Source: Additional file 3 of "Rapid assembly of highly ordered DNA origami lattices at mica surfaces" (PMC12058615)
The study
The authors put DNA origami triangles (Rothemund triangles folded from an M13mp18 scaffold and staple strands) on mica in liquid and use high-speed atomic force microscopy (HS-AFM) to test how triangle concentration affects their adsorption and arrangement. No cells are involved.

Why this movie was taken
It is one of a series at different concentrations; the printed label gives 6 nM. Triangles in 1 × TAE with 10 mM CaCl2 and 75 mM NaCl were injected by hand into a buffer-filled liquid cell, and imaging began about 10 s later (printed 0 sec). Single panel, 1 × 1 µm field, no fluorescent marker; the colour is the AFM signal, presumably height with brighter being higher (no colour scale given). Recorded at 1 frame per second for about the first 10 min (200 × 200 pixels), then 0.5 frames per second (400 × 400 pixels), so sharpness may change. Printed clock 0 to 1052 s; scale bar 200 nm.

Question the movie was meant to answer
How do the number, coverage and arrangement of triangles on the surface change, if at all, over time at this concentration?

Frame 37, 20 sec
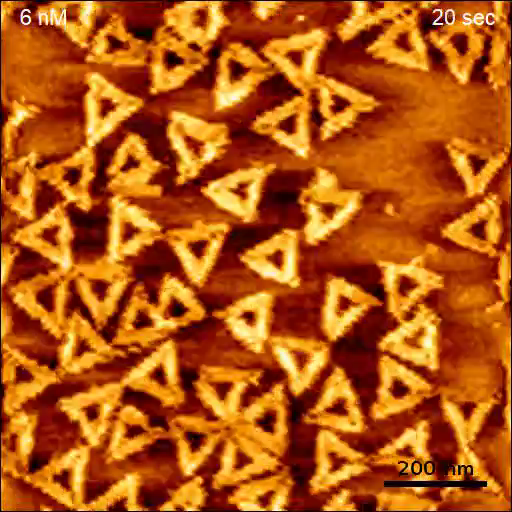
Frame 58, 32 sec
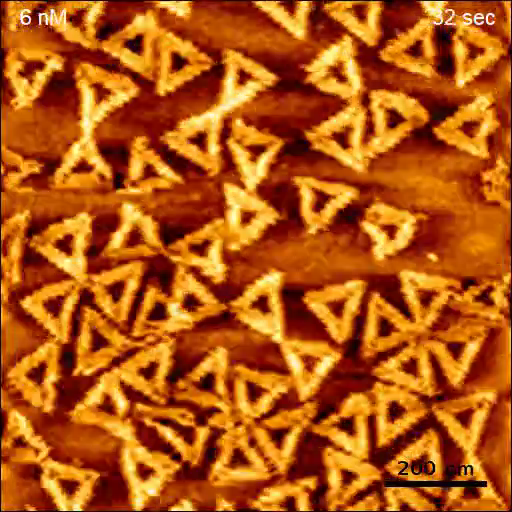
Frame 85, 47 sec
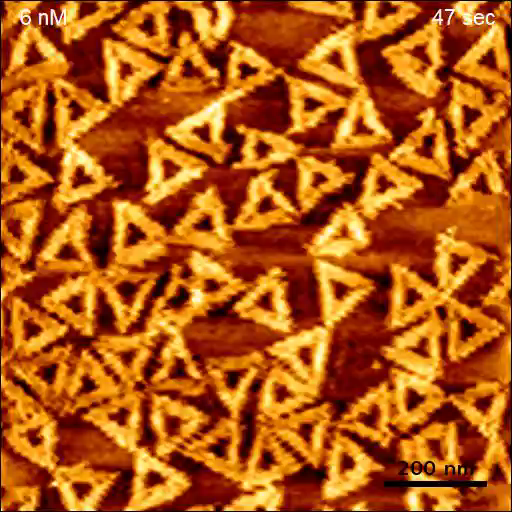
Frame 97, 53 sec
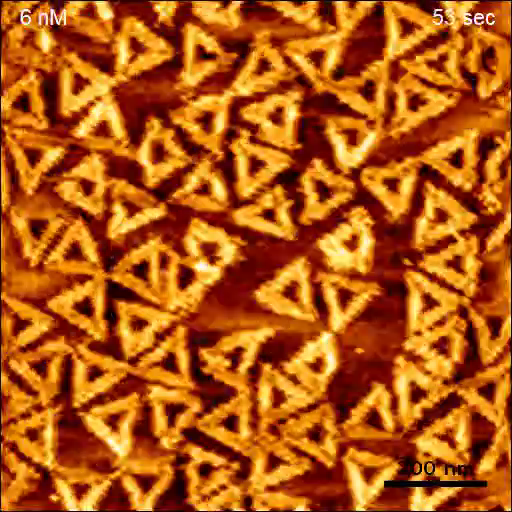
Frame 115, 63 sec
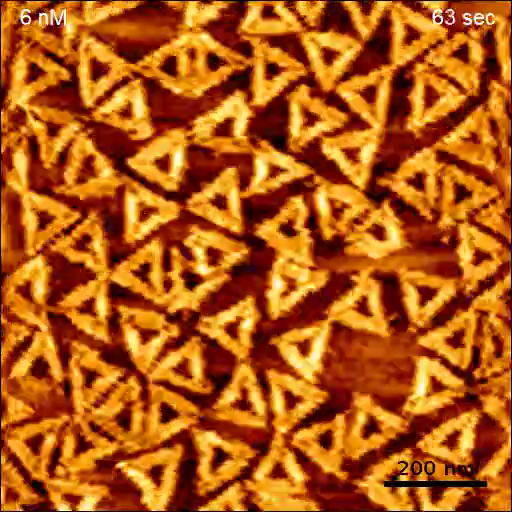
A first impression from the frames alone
Net filling slows in the disordered layer, then appears to speed up again as the lattice forms. Seen, using the counts in the notes: about 30 triangles at 0 s, nearly 60 at 20 s, just over 70 at 53 s, 75 to 80 at 77 s, about 85 at 90 s, and a lattice equivalent to about 120 at 134 s. Net gain is thus about 1.5 per s at first, about 0.4 per s from 20 to 53 s, roughly 0.2 per s from 53 to 77 s, and about 0.8 per s from 90 to 134 s. Known: irreversible random adsorption should only slow as free area shrinks. Inference: ordering may create triangle-sized sites faster than they are used up, so packing and landing help each other and the disordered layer is a kinetic bottleneck. Alternatives are delayed mixing after hand injection, sliding in from outside, and the last value coming from lattice spacing rather than a count.

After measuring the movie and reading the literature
DNA triangle layer fills, pauses, then fills again
At 6 nM, DNA triangles on mica stop increasing in number for about 18 seconds at three quarters of full density and then fill in again, but similar stop-and-go filling starts in sparse, disordered fields in other movies, so uneven delivery after injection is the likelier cause than ordering.

The reader saw triangles fill the surface ever more slowly, then faster as the lattice appeared, and proposed that ordering opens landing sites. I counted triangles in the sampled frames with rotating triangle templates, checked on overlays.

The deciding tests went mostly against the proposal. Taken alone, the 6 nM counts cannot be separated from a steadily slowing curve (p=0.155). The pattern is still visible: density climbs from 30 to 79 per square micrometre in 70 s, stays flat until 88 s, gains 0.71+-0.12 per s until 104 s, then slows to 0.27 per s. The authors' curve from the same images shows the same kink. The second rise is shorter than claimed, and the lattice holds about 100-106, not 120.

Late speed-ups appear in 5 of 5 movies, beyond noise in 3, but start anywhere from about 40 to 78 per square micrometre. At 10 nM the rate jumps to about 2 per s from a sparse field with ample room and almost no pairing. Ordering cannot be the general cause.

At 6 nM one measurement does favour the reader. While the count is flat, the fraction of triangles with two or more edge-matched neighbours rises from about 0.15 to 0.37. This repeats in 0 of 4 other movies: 12 nM pauses without pairing and then speeds up, 8 nM pairing falls, 10 nM has none, and 4 nM pairing rises together with the count. Insertable space at 6 nM does not clearly open first, and whole-field order comes later. Since almost no existing gap could take a triangle by 70-83 s, yet about 25 more per square micrometre enter, neighbours must move; that is inference. Simulated hard triangles under constant supply stalled at 63-70 of 106 sites, so they do not decide.

The simplest reading is uneven arrival from solution. The paper states that concentration at the mica rises gradually, that hand injection varies, and that a different injection volume delays assembly. Nobody measured arrival itself, and there is one small field per concentration. Sliding from outside and tip disturbance are untested.

The finding is therefore mostly ordinary. The curve is in Fig. 2a, the delivery explanation is in the text, and mobile origami making room for newcomers is an accepted idea. What remains unreported is pairing at constant density in one movie. Repeated fields on mica immersed in premixed solution would test it.

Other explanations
1. Ordering opens landing sites and causes the second rise at 6 nM (about 10% as main cause). FOR, 1 of 5 movies: at 70-88 s (76-81 per square micrometre) the fraction of triangles with two or more edge-matched neighbours rises from about 0.15 to 0.37 (rank correlation 0.92; 0.83-0.97 for three tolerances). AGAINST: 12 nM has a flat count (64-71) from 78 to 97 s with no pairing rise (rho -0.12, p=0.71) and still speeds up afterwards; 8 nM pairing falls before its speed-up (rho -0.68); 10 nM has almost none; 4 nM pairing rises only together with the count. Insertable space at 6 nM does not clearly grow (0.1-0.5%). Whole-field orientation order rises at 112-130 s, after the count step.
2. Noise or missed triangles (about 15%): the concavity test at 6 nM is not significant; blurred triangles missed in the pause could hide a gain of 2-4, not the whole step.
3. Sliding in from outside the field: not tested; net counts in one field cannot separate it from landing.
4. Tip disturbance: not testable; the authors report only a minor effect on final order.
5. Constant supply of hard mobile triangles: 6 simulation runs slowed and stalled at 63-70 of 106 sites with no second rise. They never reached the lattice, so they neither support nor exclude rival 1.

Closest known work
PMC12058615 (opened, source; nearest): same data, plots the kinked coverage and gives the delivery explanation; does not discuss the pause or pairing before filling.
PMC9853508 (opened, passages read): review saying mobile origami on mica optimise their arrangement 'to accommodate more incoming DNA origami', the proposed mechanism in general form; no pause and second rise in the passages read.
PMC8252642 (opened, passages read): homogeneity of triangle lattices over large areas; mentions local concentration variation; no second rise.
PMC4560778 and PMC9268156 (abstract openings only, not opened): HS-AFM of lattice formation on lipid bilayers, other surface.
Left as new: only the pairing rise at constant count in one movie, which did not repeat.

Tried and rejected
Whole-field order as trigger: it rises after the count step. A common critical density: onsets range from about 40 to 78. Free space opening before the step: no clear rise. Pairing before filling as a general rule: 0 of 4 other movies. Lattice value of 120: rejected by count. Hard-triangle simulation: stalls below the dense regime, so not used to decide. The first concavity script failed on syntax and was rerun. Two searches on adsorption theory returned nothing relevant. The 10 nM fall after about 140 s appears only at the stricter detection cut-off and was ignored.

